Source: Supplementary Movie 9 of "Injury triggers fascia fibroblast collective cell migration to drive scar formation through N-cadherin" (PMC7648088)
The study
The authors study how fibroblasts behave after injury in mouse tissues that differ in how they scar. They use live wounds and an explant culture, "scar-like tissue in a dish" (SCAD), in which a small full-thickness disc of tissue is cut out and kept alive in medium.

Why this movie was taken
It shows the oral version of the explant, a disc cut with a 2 mm punch from the cheek (buccal mucosa) of a newborn Wnt1Cre;R26mTmG mouse, for comparison with back-skin explants. No drug is mentioned. Cells of the Wnt1 lineage, which include the fibroblasts of interest, carry membrane GFP (green); all other cells carry membrane tdTomato (red). Single panel, multi-photon z-stacks shown as one view (probably a projection or 3D rendering). Stacks were taken every 15 min. The description says 72 to 96 h of culture, but the printed clock runs from 0:00:00 to 13:45:00, so the film seems to cover only part of that period. A scale bar is drawn; its length is not given.

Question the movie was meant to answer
How are the green Wnt1-lineage cells arranged, how do they move, and does the tissue change shape over time?

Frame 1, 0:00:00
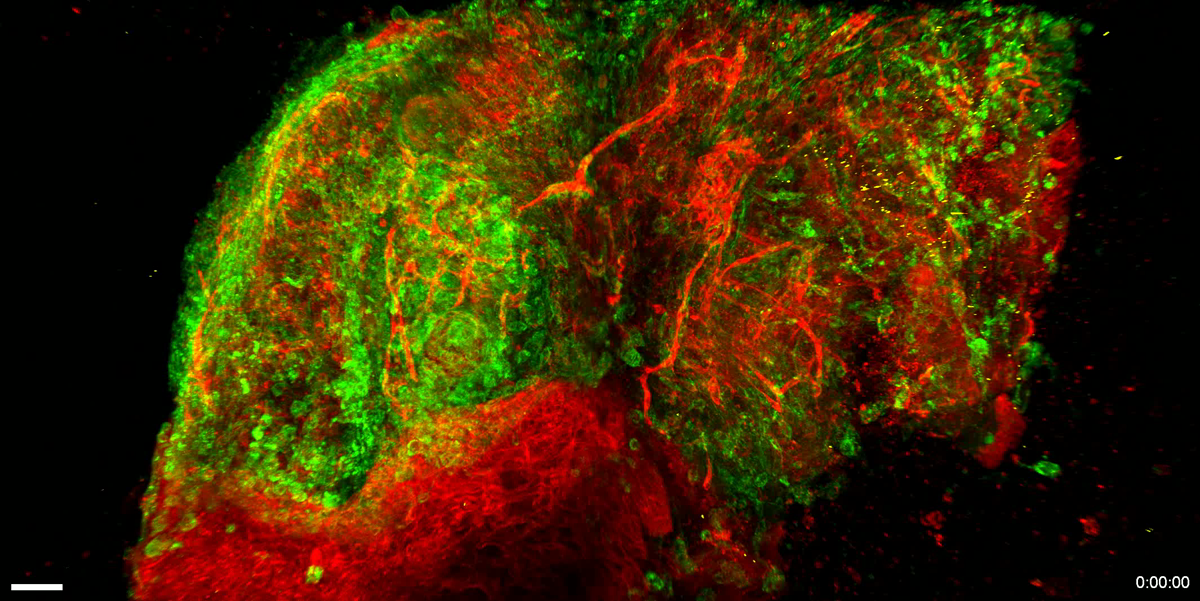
This is a living disc of newborn cheek lining, in which connective-tissue fibroblasts, blood vessels, epithelium and probably some muscle survive together without blood flow. In the face, many fibroblasts descend from neural crest, so Wnt1Cre marks them with membrane GFP; the same lineage gives rise to Schwann cells and many facial pericytes, so GFP alone does not prove a cell is a fibroblast. Fibroblasts normally build and maintain the matrix beneath the epithelium, and after injury they can migrate, deposit matrix and pull on it. Oral mucosa is known to scar less than back skin, and the film asks whether its fibroblasts move singly or together, and whether they deform the tissue.

By this stage of culture the explant still has organised architecture. GFP-positive cells pack densely along one outer rim and in bands and whorls inside, some rounded and others elongated, and thin out elsewhere. Branching tdTomato-positive cords are probably vessels whose endothelium persists; GFP along some could be pericytes or overlying fibroblasts. A dense, fibrous-looking tdTomato sheet, probably epithelium or muscle, borders the GFP-rich stroma sharply. A darker cleft divides two lobes, and a few cells lie loose outside. A single frame cannot show migration or contraction.

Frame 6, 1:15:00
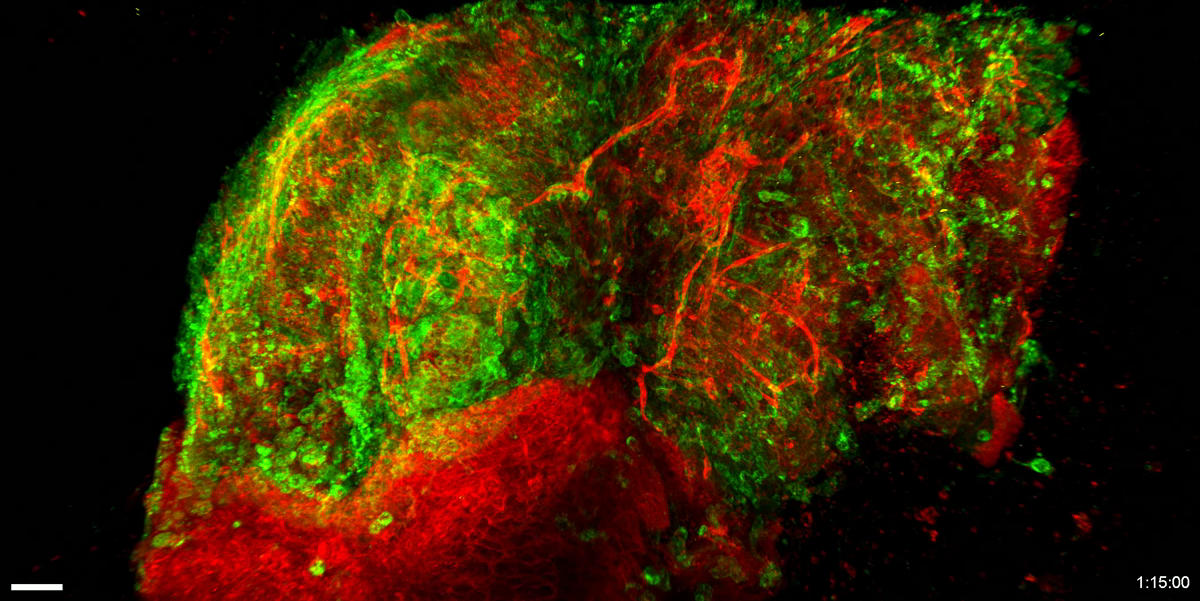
The GFP-rich stroma of one lobe is drawing inward, and it shortens more than the rest of the explant. Over 75 minutes its outer rim and the pocket of rounded GFP cells beside the tdTomato sheet move toward the dense GFP column, exposing more of the sheet's edge. The cord-bearing lobe shifts the opposite way, less than half as far, so the lobes converge and stage drift alone cannot explain it. Loose cells outside also edge toward the disc, so part of the convergence belongs to the whole field; the extra shortening of the GFP-rich lobe, about 2% in width against under 1% in the other, is local. Neighbouring cells largely keep their order, which suggests tissue carried along together rather than cells crawling independently. Fibroblasts pulling on shared matrix could do this, though passive curling or settling remains possible.

Single cells also change: a rounded GFP cell appears over the tdTomato sheet at 0:15 and is one of a close pair by 0:30, through division, a second cell arriving, or both rising from below. The sheet now shows polygonal, honeycomb-like membranes, which favours epithelium over the muscle I had left open.

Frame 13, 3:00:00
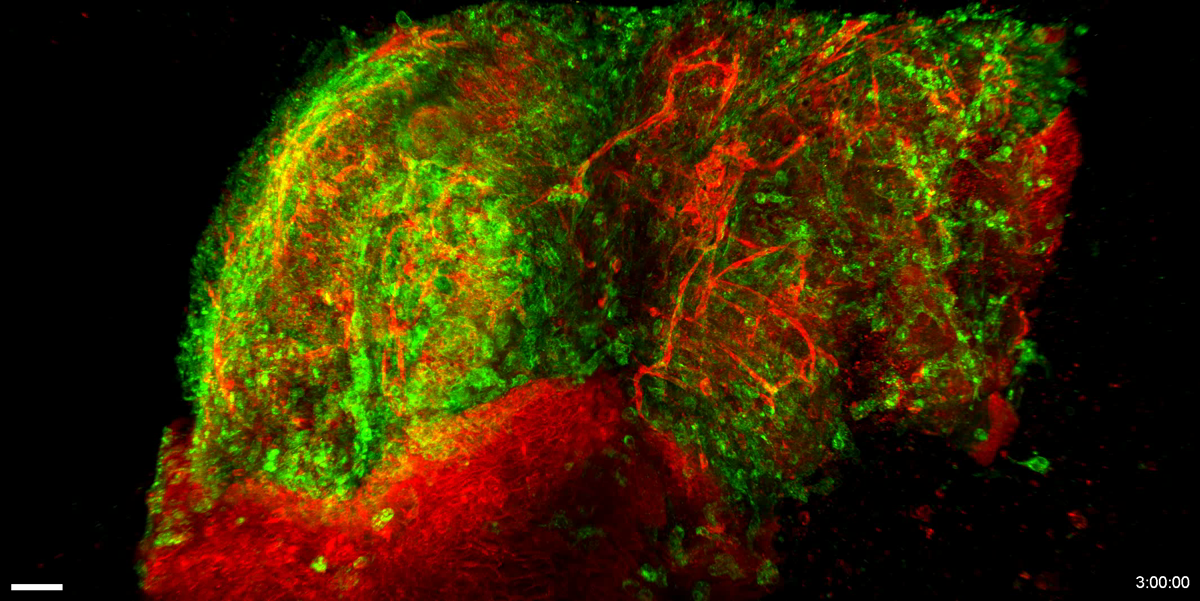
The explant is still drawing together, but more slowly. Over 105 minutes the GFP-rich rim and pocket move inward almost as far as they did in the first 75, so their speed falls by roughly 40%, while the other lobe keeps edging the opposite way. The shortening is again strongest in the GFP-rich lobe, about 2% in width, and loose cells outside still share part of the field's movement. A gradual slowdown fits stroma relaxing toward a balance between cell tension and matrix resistance, although settling of the disc would slow in a similar way.

Between the dense column and the cleft, a tdTomato-positive layer with fine polygonal membranes, much like the neighbouring epithelium, extends further over the GFP-rich whorl, and finer parts of the vessel-like lattice there grow harder to see. Epithelium is probably creeping across the stroma, though tissue rising into view could look similar.

The rounded GFP cells in the pocket change outline and spacing without a stream in one direction. The GFP pair over the sheet stays together, and its origin remains unresolved. The outlying GFP cell near the tdTomato flap keeps a process pointing back to the explant and does not crawl away.

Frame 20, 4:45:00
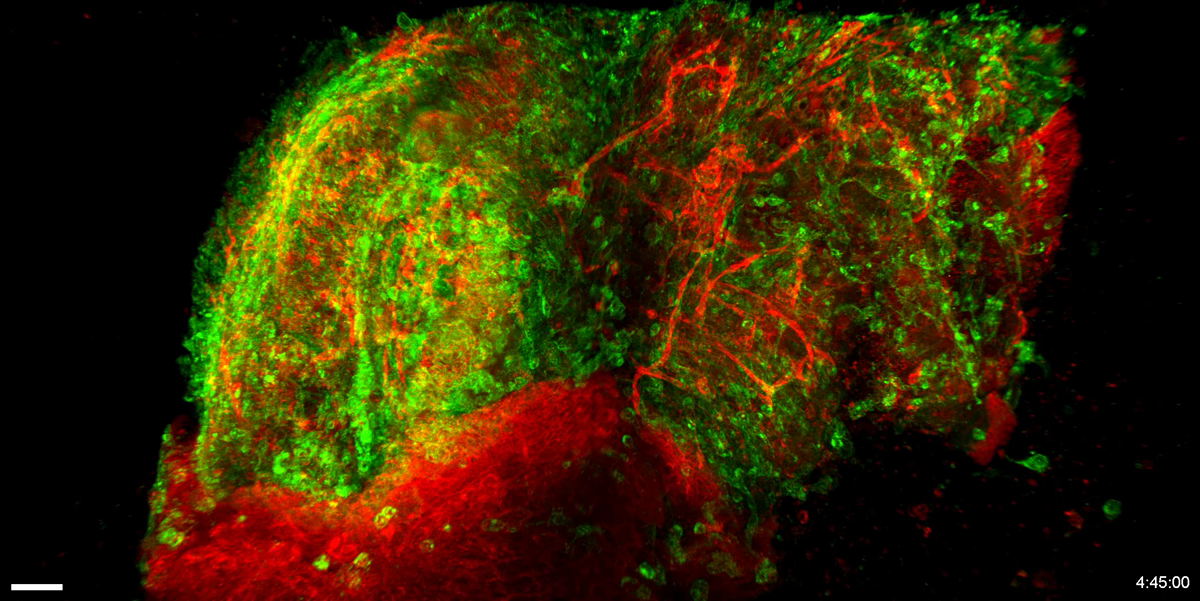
The GFP-rich stroma beside the probable epithelium keeps compacting, and keeps slowing. The cell pocket and the tdTomato cord near the outer rim edge toward the dense GFP column, while the column, the epithelial border and the GFP pair on the sheet shift much less. The pocket narrows as a group, with its cells keeping roughly their order. That gradient argues against whole-explant drift and fits cells pulling on shared matrix, although local curling would look similar. The polygonal tdTomato layer now covers much of the stroma between column and cleft, and parts of the vessel-like lattice disappear where it arrives, so some of that loss is probably covering rather than regression.

The other lobe keeps its vessel-like framework, and individual GFP cells and thin processes stand out more clearly among its cords, perhaps because cells are extending or because tissue has shifted in depth. Several more GFP cells come into view on the epithelium by 4:15, some rounded and one spindle-shaped, and stay there; they may have emerged from the stroma or risen into the imaged depth. A rounded GFP cell appears outside the explant at 4:00, is missing at 4:15 and reappears elsewhere at 4:30, so it is loose and being carried by the medium rather than crawling.

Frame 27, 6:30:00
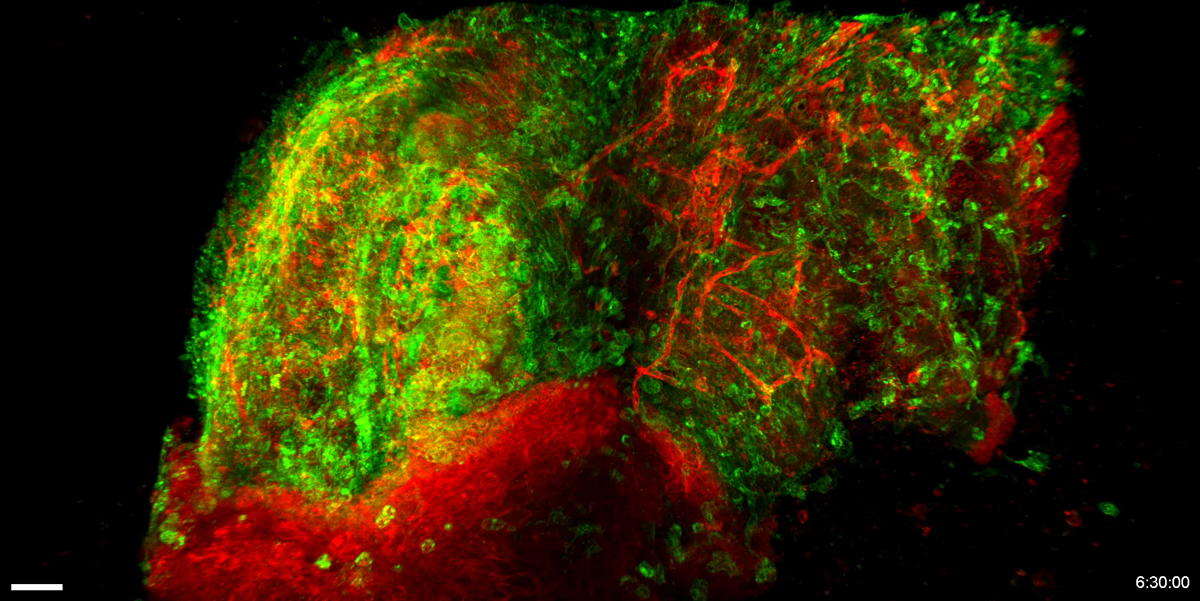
The explant is now close to mechanical balance. The compaction described at 4:45 has become small, with the tdTomato cord near the outer rim, the dense GFP column and the epithelial border keeping almost the same spacing over 105 minutes. The GFP cells beside the epithelium mostly rearrange in place: their pocket edges slightly toward the column and its rounded outlines become less distinct, but no cells stream out. That fits fibroblasts held by neighbours and matrix, though a small change in depth could also blur the outlines.

A GFP cell just outside the tissue is also active. The cell beside the tdTomato flap takes on a more irregular outline with short projections, while its tapered process still points to the flap and its body stays in place. It is probably alive and remodelling its cortex by actin-driven probing while tethered, without productive migration.

In the other lobe the main vessel-like branches persist, so the framework shows no general collapse. The thick cord that crossed the cleft has, however, thinned toward the GFP-rich side, which could be endothelial regression without flow or a change in depth.

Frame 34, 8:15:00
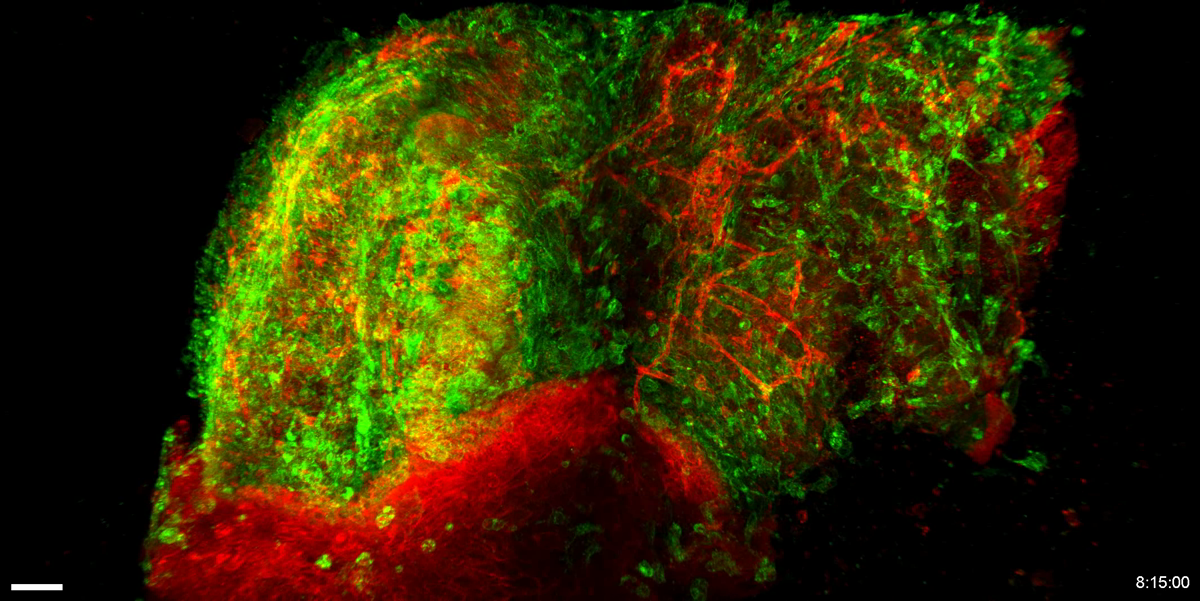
The explant's width barely changes now, and most of the activity comes from individual GFP cells and from tissue beside the epithelium. The pocket and the dense column stop approaching the epithelial border and begin to slip slightly away from it, while the epithelium itself stays put; the stroma may be pulling back from the border, or its surface may be changing depth. In the pocket, rounded outlines become distinct again without cells leaving, so their blurring at 6:30 was probably a reversible change of shape or depth. The polygonal tdTomato layer now fills most of the stroma between column and cleft.

In the other lobe, vessel-like branches stay put while GFP cells near the outer margin show brighter bodies and finer processes, and one oblique process there lengthens. They are probably probing the matrix in place, as no common direction of travel emerges.

The loose rounded GFP cell outside the explant shifts abruptly by 6:45 and is gone by 7:00, which again fits passive drift. The cell beside the flap stays, consistent with a firmer tether.

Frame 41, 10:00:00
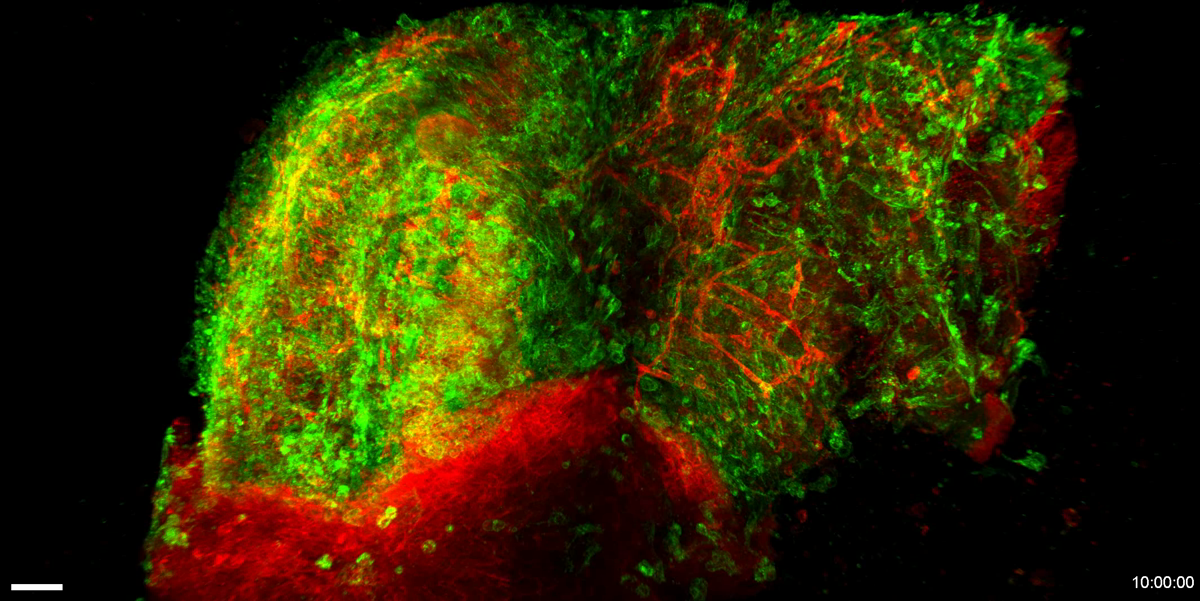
GFP-positive cells are remodelling locally while the explant keeps its width. In the lobe with the vessel-like cords, cells near the outer margin now form longer, straighter processes. One of these becomes a distinct oblique strand by about 9:30 and persists to 10:00, well over twice as long as at 6:30. Such lines probably reflect fibroblasts spreading along aligned matrix or linking end to end, though a Schwann cell or pericyte process could look similar. This goes beyond the probing in place I suggested at 8:15, but shows elongation and alignment rather than clear travel.

Beside the epithelium, slender GFP profiles become clearer in the gap between the pocket and the dense column, while the pocket itself stays packed. They may be cells bridging the two groups, or cells already there coming into better view. Pocket, column and the lower rim keep slipping together away from the nearly still epithelium, by about as much as or more than in the previous interval. Their shared movement suggests stroma pulling or tilting back as one sheet, without narrowing the explant. The cell beside the flap remains anchored.

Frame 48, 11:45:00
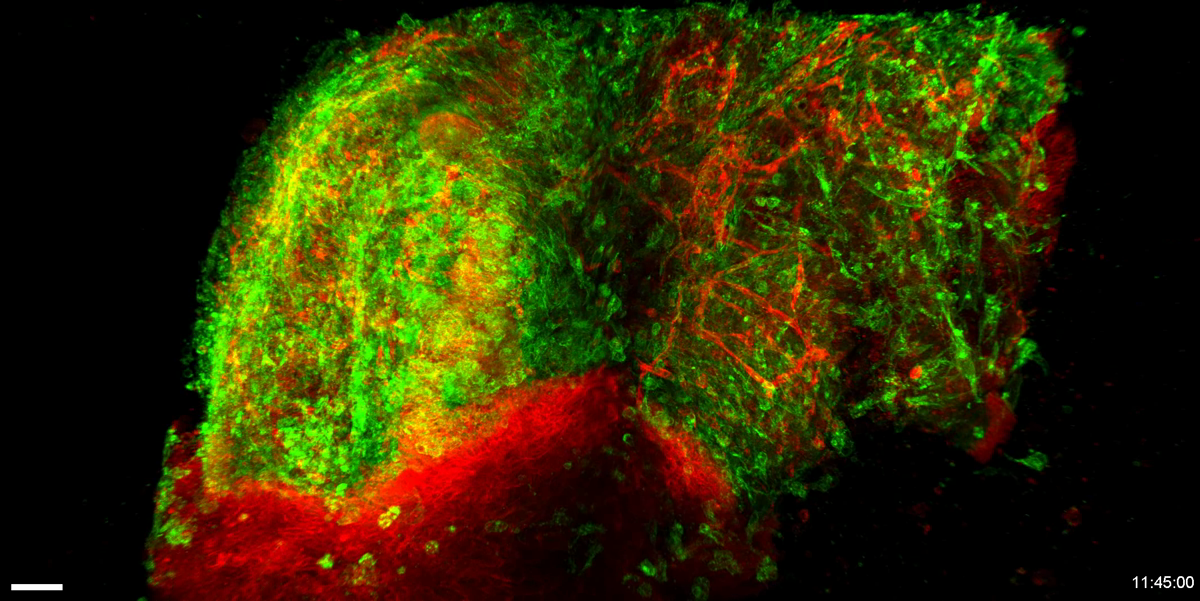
The explant keeps its width, so no renewed narrowing is evident, while GFP cells continue to reshape within it. The vessel-like cords of the other lobe retain their branching. Beside the epithelium, the pocket, dense column and lower rim slip a little further from the border together, continuing the slow retreat seen since 8:15 rather than holding their spacing. The pocket cells remain tightly grouped but become more distinct, and the group reaches closer to the column. This looks more like cells spreading within the cluster than like cells streaming out, although a small change in depth could contribute.

In the other lobe, elongated GFP cells stand out more clearly near the cords. The oblique strand near the outer margin shortens slightly but stays continuous, and a second one nearer the cords grows brighter, so these are lasting alignments rather than brief extensions. Fibroblasts could be holding to aligned matrix and adjusting their ends while their neighbours remain anchored. The cell beside the flap also stays put, and no common direction of migration appears.

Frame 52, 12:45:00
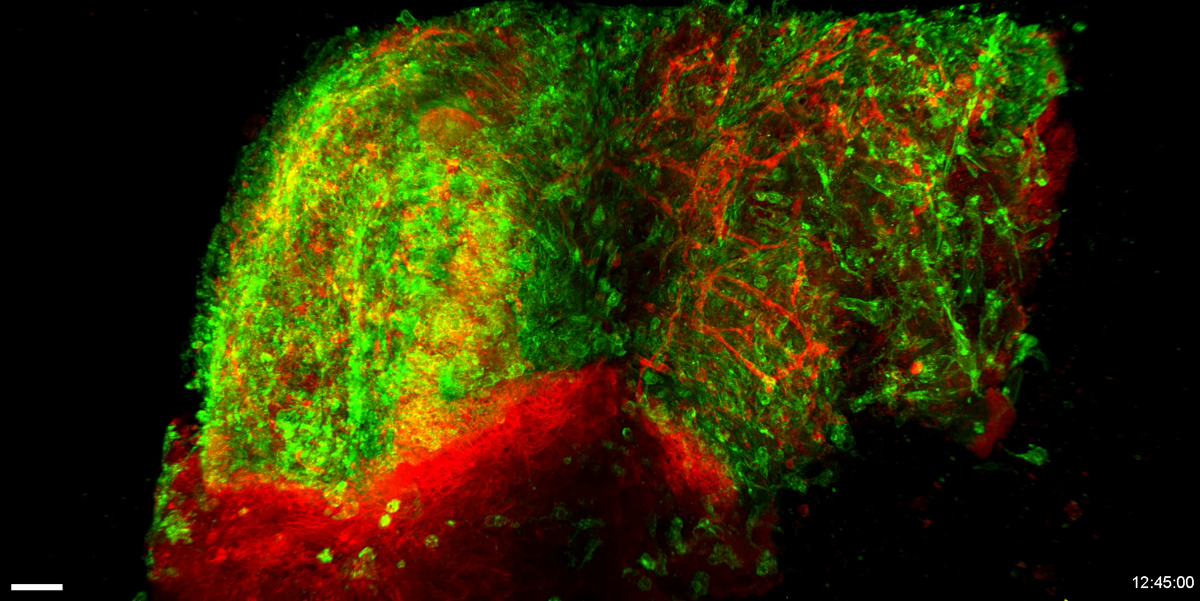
The clearest biological change is in the GFP pair on the probable epithelium. Together since 0:30, the two cells begin to part around 12:15 and have a visible gap between them by 12:30 that persists at 12:45. The epithelium and the faint GFP cells around them keep their spacing, so the pair is probably loosening its contact through local cell movement rather than being carried apart by stretching tissue. Both cells stay compact, without the long processes of a typical crawling fibroblast. Their separation shows two distinct cells but cannot tell sisters after a division from neighbours that met.

Meanwhile both lobes, the epithelium and loose cells outside begin to creep the same way, a little faster each interval. Because unattached cells share it, this creep is movement of the whole field rather than contraction. In the stroma, the pocket and dense column keep their spacing; the pocket gains no further ground, so the approach at 11:45 has not become sustained movement. The vessel-like cords hold their pattern while elongated GFP cells near the outer margin of their lobe subtly change shape, consistent with anchored cells adjusting their grip on matrix. No collective migration is evident.

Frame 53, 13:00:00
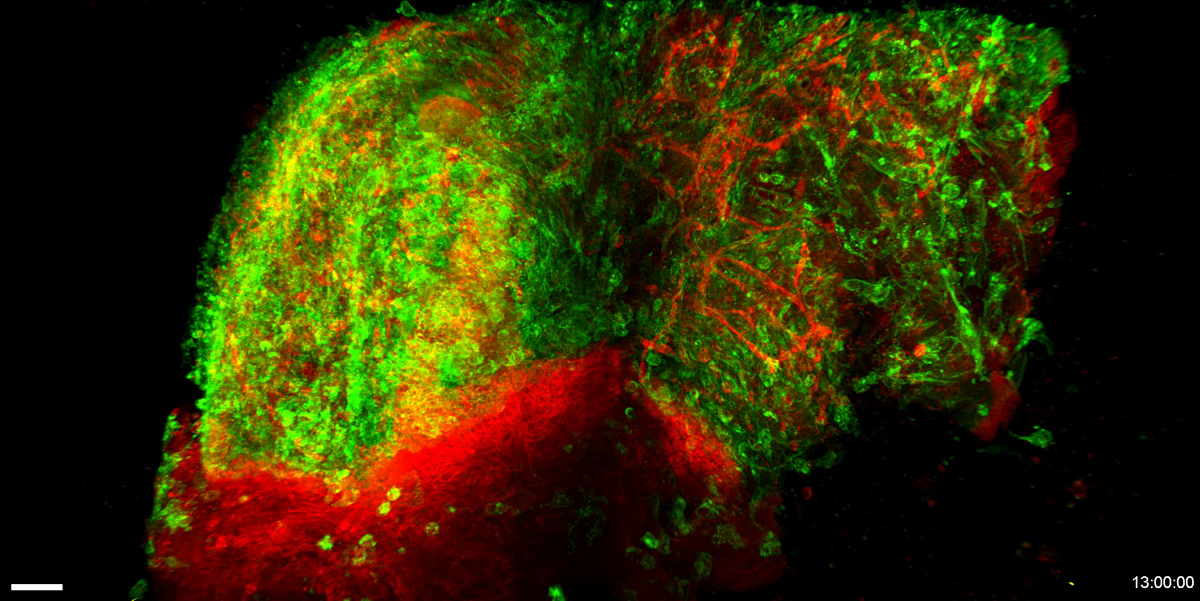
The explant is displaced as a piece, without contracting. Within one 15-minute interval both lobes, the probable epithelium and even the cell beside the flap shift the same way, bringing extra GFP cells into view at the sheet's far edge. The vessel-like cords move with their branch points almost equally spaced, and the lone tdTomato cell near them travels along. Loose cells lying clear of the tissue make nearly the same jump, so it belongs to the whole field, most simply a shift of the stage or of the support holding disc and loose cells, rather than to fibroblasts pulling. It continues the slow common creep of the previous hour in a much larger step. The cord-bearing lobe, out to its margin, moves about half again as far as the GFP-rich lobe and epithelium, so some tilt or flexing is added.

Rounded GFP outlines stand out between the cords and epithelium, and nearby slender cells look broader. A change in depth probably explains much of this, so I would not read it as cells rounding up. The GFP pair keeps its gap, so their separation survives the jump.

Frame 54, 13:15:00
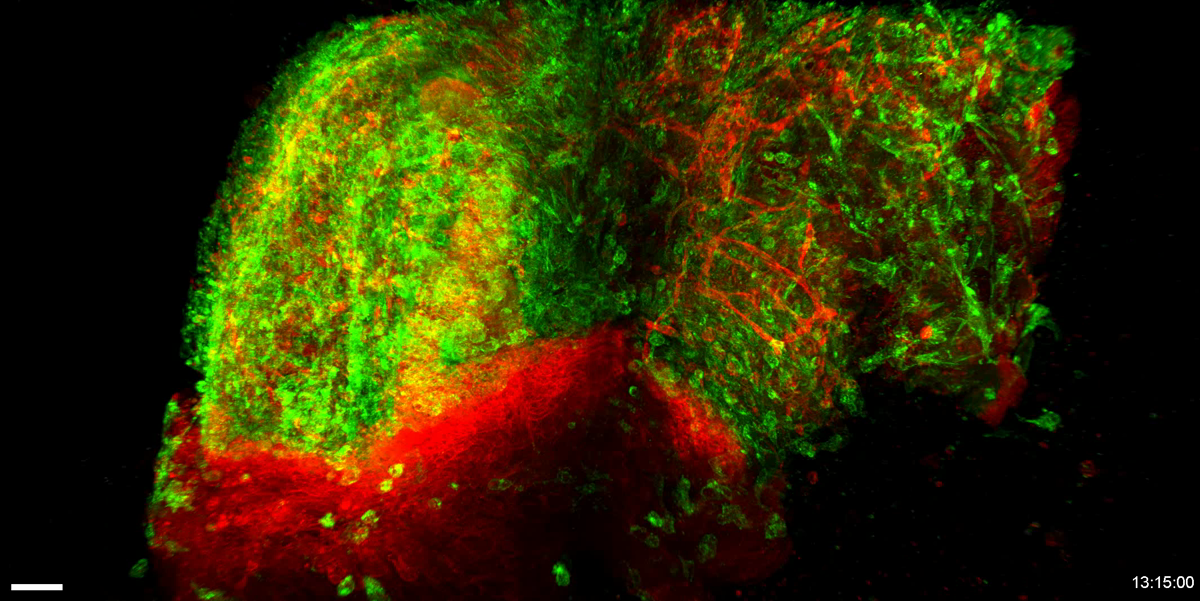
The explant shifts again as a nearly intact piece, in the same direction as at 13:00. The epithelial border, GFP column and GFP pair travel together with their spacing almost unchanged, and more GFP cells enter view at the sheet's far edge. Loose cells outside the tissue move with them, so this is again mainly a shift of the whole field rather than of the disc on its support. This time the GFP-rich lobe and epithelium move somewhat more than the vessel-like cords, whereas the cord region led before, so some tilting or flexing probably adds to it. Fibroblast contraction should draw landmarks closer together, and the main ones keep their spacing.

In the cord-bearing lobe, GFP cells that looked broad at 13:00 are slender again and rounded outlines are fewer. Such rapid reversal supports a change in depth or movement during the stack rather than coordinated cell rounding. The pair's gap persists, and the cell beside the flap travels with the tissue, with no clear independent migration.

